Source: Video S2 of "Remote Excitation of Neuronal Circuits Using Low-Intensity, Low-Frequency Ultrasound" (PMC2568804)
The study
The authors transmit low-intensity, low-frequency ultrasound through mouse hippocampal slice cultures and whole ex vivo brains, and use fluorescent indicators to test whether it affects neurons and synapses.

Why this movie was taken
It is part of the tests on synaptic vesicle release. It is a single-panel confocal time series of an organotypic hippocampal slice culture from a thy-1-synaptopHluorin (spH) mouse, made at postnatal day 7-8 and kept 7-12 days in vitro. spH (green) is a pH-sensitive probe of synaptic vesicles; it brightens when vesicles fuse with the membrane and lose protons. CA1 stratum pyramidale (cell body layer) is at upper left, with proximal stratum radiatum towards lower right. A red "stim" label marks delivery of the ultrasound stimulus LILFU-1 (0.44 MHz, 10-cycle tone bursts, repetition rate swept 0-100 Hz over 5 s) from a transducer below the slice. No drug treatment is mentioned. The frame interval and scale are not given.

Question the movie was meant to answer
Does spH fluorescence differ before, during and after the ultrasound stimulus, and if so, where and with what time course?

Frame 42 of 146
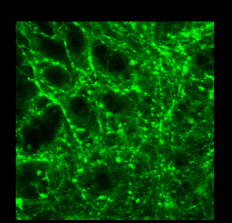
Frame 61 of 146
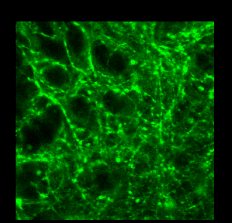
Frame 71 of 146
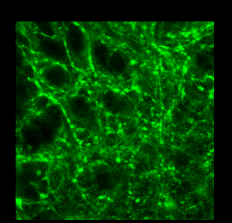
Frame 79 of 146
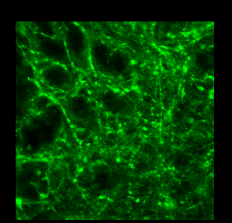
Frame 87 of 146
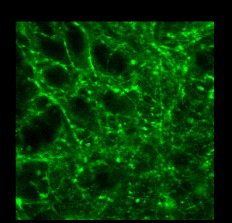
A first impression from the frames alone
The spH fall starts as a shoulder and speeds up for tens of frames before slowing. Seen: after the mark ends, spH climbs about 12 more frames to +41%. It then falls slowly (41 to 37% by frame 61), faster (about 0.7% per frame to frame 71), and fastest at nearly 1% per frame around frames 80-94, before slowing again. Established: one first-order retrieval step starting when release stops would fall fastest at the peak. Inference: either release tails off over many seconds after the sound, or there is a lag, such as endocytosis followed by reacidification in series or a limited endocytic capacity that saturates. If the mark spans 5 s, the fastest recovery comes about 11-14 s after the sound. The notes treat this as slow retrieval but do not use the sigmoid shape, which is a clue to mechanism. A slow pH or temperature transient could have the same shape.

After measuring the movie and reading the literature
Synapse signal recovers slowly at first, then faster
In one brain-slice movie, the synaptic vesicle signal lingers near its peak after an ultrasound stimulus and falls fastest only many seconds later; an apparent frame-smoothing filter exaggerates the delay but does not create it, the cause is untested, and the paper's own plots show a milder version of the same shape.

What cannot be told comes first: one spH movie, one slice and one stimulus cannot separate continued release from delayed or capacity-limited retrieval. The drug and acid tests that could were not done here.

spH reports vesicle protein exposed to neutral pH. If release stopped with the sound and retrieval were one first-order step, brightness should fall fastest at once. It does not. The raw field mean peaks at frame 51, 12 frames after the label ends, and falls fastest near frame 83. The first reader's numbers are accurate.

The main surprise is that the movie does not look raw. Pixel noise persists from frame to frame with retention near 0.79, and opening noise shrinks as a Kalman-type running filter predicts, though that test prefers 0.85. Synthetic stacks behave as expected and Video S1 shows no such memory. I found no mention in the passages read. Inverting the filter moves the bleach-corrected peak from frame 55 to 50-51. The shoulder shortens but survives: slope grows about three-fold, from -0.28 to -0.82 points per frame, steepest at 80-83. An immediate exponential fall through the same filter would be steepest by frame 49-56.

The acceleration appears in 107 of 120 tiles and 173 of 218 puncta; 13 and 45 lack it, and no noise-only null was run. It holds at every bleach rate and brightness class tried and in 105 puncta that returned to baseline. Against this, fine structure changes over the same frames, so some focus or tissue movement is likely, although sharpness is constant.

The fractional loss rate climbs about five-fold by frame 90. Whether it then levels depends on the bleach correction. A release tail plus first-order retrieval fits best, but its two time constants are equal, making it mathematically the same as two serial steps. Strict saturation fits only the middle.

The paper already plots a milder form. Figure 5B has a rounded top, then a faster fall; Figure 5F's CNQX+APV trace keeps a shoulder, against late glutamatergic firing as sole cause; Figure 5G's fall after 250 stimuli is nearly linear. Figures 5D and 6B show little shoulder (by eye). The nearest paper opened, PMC4117485, already treats retrieval as serial steps.

Verdict: the observation is real in this movie, its mechanism unresolved, and it is a fairly ordinary case of known kinetics. The useful by-product is that kinetics should not be read from this movie without undoing its filter.

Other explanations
1. Temporal filter makes the shoulder. FOR: noise shows a Kalman-type filter. AGAINST: release stopping at frame 39 with immediate exponential retrieval (3 of 3 time constants, 20-60 frames), passed through the filter, is steepest at frames 49-56, not 83; inversion leaves the shoulder. It delays the peak by about 4-5 frames. As sole cause: under 3%.
2. Bleaching, clipping or display scale. AGAINST: similar steepest frames for all bleach rates and 6 of 6 brightness classes; little saturation. Display gamma is unknown and cannot be tested. About 5%.
3. Focus or tissue movement. FOR: fine structure changes from baseline to a different end pattern over frames 27-97, the same frames as the shoulder, and the second component carries 16% of pattern variance; of 202 baseline puncta 46 end over 10% dimmer and 51 over 10% brighter. AGAINST: fine/mid sharpness constant (0.66-0.67) and the shoulder is equally clear in the 105 puncta that returned to baseline. No structural marker channel exists, so axial motion cannot be measured directly. As main cause: about 10%.
4. Pure saturation of retrieval. FOR: near-linear stretch at frames 70-100; near-linear fall after 250 AP in Fig. 5G. AGAINST: strict saturation predicts a constant slope from the peak, but slope grows about three-fold. Alone: about 10%.
5. Recurrent glutamatergic firing after the sound. AGAINST: the averaged CNQX+APV trace in Fig. 5F (84 from 4 slices, other recordings) keeps a shoulder (by eye). Not tested in this slice. Unlikely as sole cause.
6. pH or temperature transient. AGAINST: TTX and BoNT/A leave only a small signal in Fig. 5F, so passive heating is probably small. An activity-driven pH change would also be lost in TTX and is not excluded. About 5%.

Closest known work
Nearest, PMC4117485 (opened): spH in cultured rat hippocampal neurons at room temperature; endocytosis and reacidification as two serial steps, alkaline-vesicle time course fitted by an alpha function with a delay; reacidification tau 9-23 s depending on the train. Same: probe, temperature, a serial scheme that can give a lag. Differs: acid-quench assay and electrical trains. What is left as new: only the length of the lag in this one ultrasound movie.
PMC4997357 (opened): "endocytic capacity", retrieval slows above a surface load (300 AP at 10 Hz). Differs: reported as longer time constants, not an accelerating fall.
PMC3728620 (opened): endocytosis time constant changes with AP number, single-exponential fits of good quality, which runs against an accelerating fall after small trains (10-100 AP).
PMC4881416 (opened): VAMP4-pHluorin; some terminals keep rising after the train, ascribed partly to asynchronous release. Differs: reporter, minutes-long scale.
PMC7685170 (abstract in a check only, not opened): mossy fibre asynchronous release lasting seconds.
PMC2671224 and PMC6674811 (not available): primary papers on endocytic capacity and reacidification, so priority there is unchecked.

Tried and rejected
As causes: duplicate frames, saturation, lateral drift, bleaching; temporal filter alone; averaging over mixed boutons (a check and mathematics); focus loss alone.
Failed: choosing between release tail and two serial steps, as the fits are degenerate. The free-floor exponential hit its bound in one start and gave impossible negative floors in the others. The later levelling of the loss rate did not survive weaker bleach correction, so it is not claimed as robust.
Not run: noise-only null for the tile and punctum counts; two-step and saturable fits that allow a remaining rise; any other spH movie (none exists). Checks stopped on script errors after printing the numbers cited.

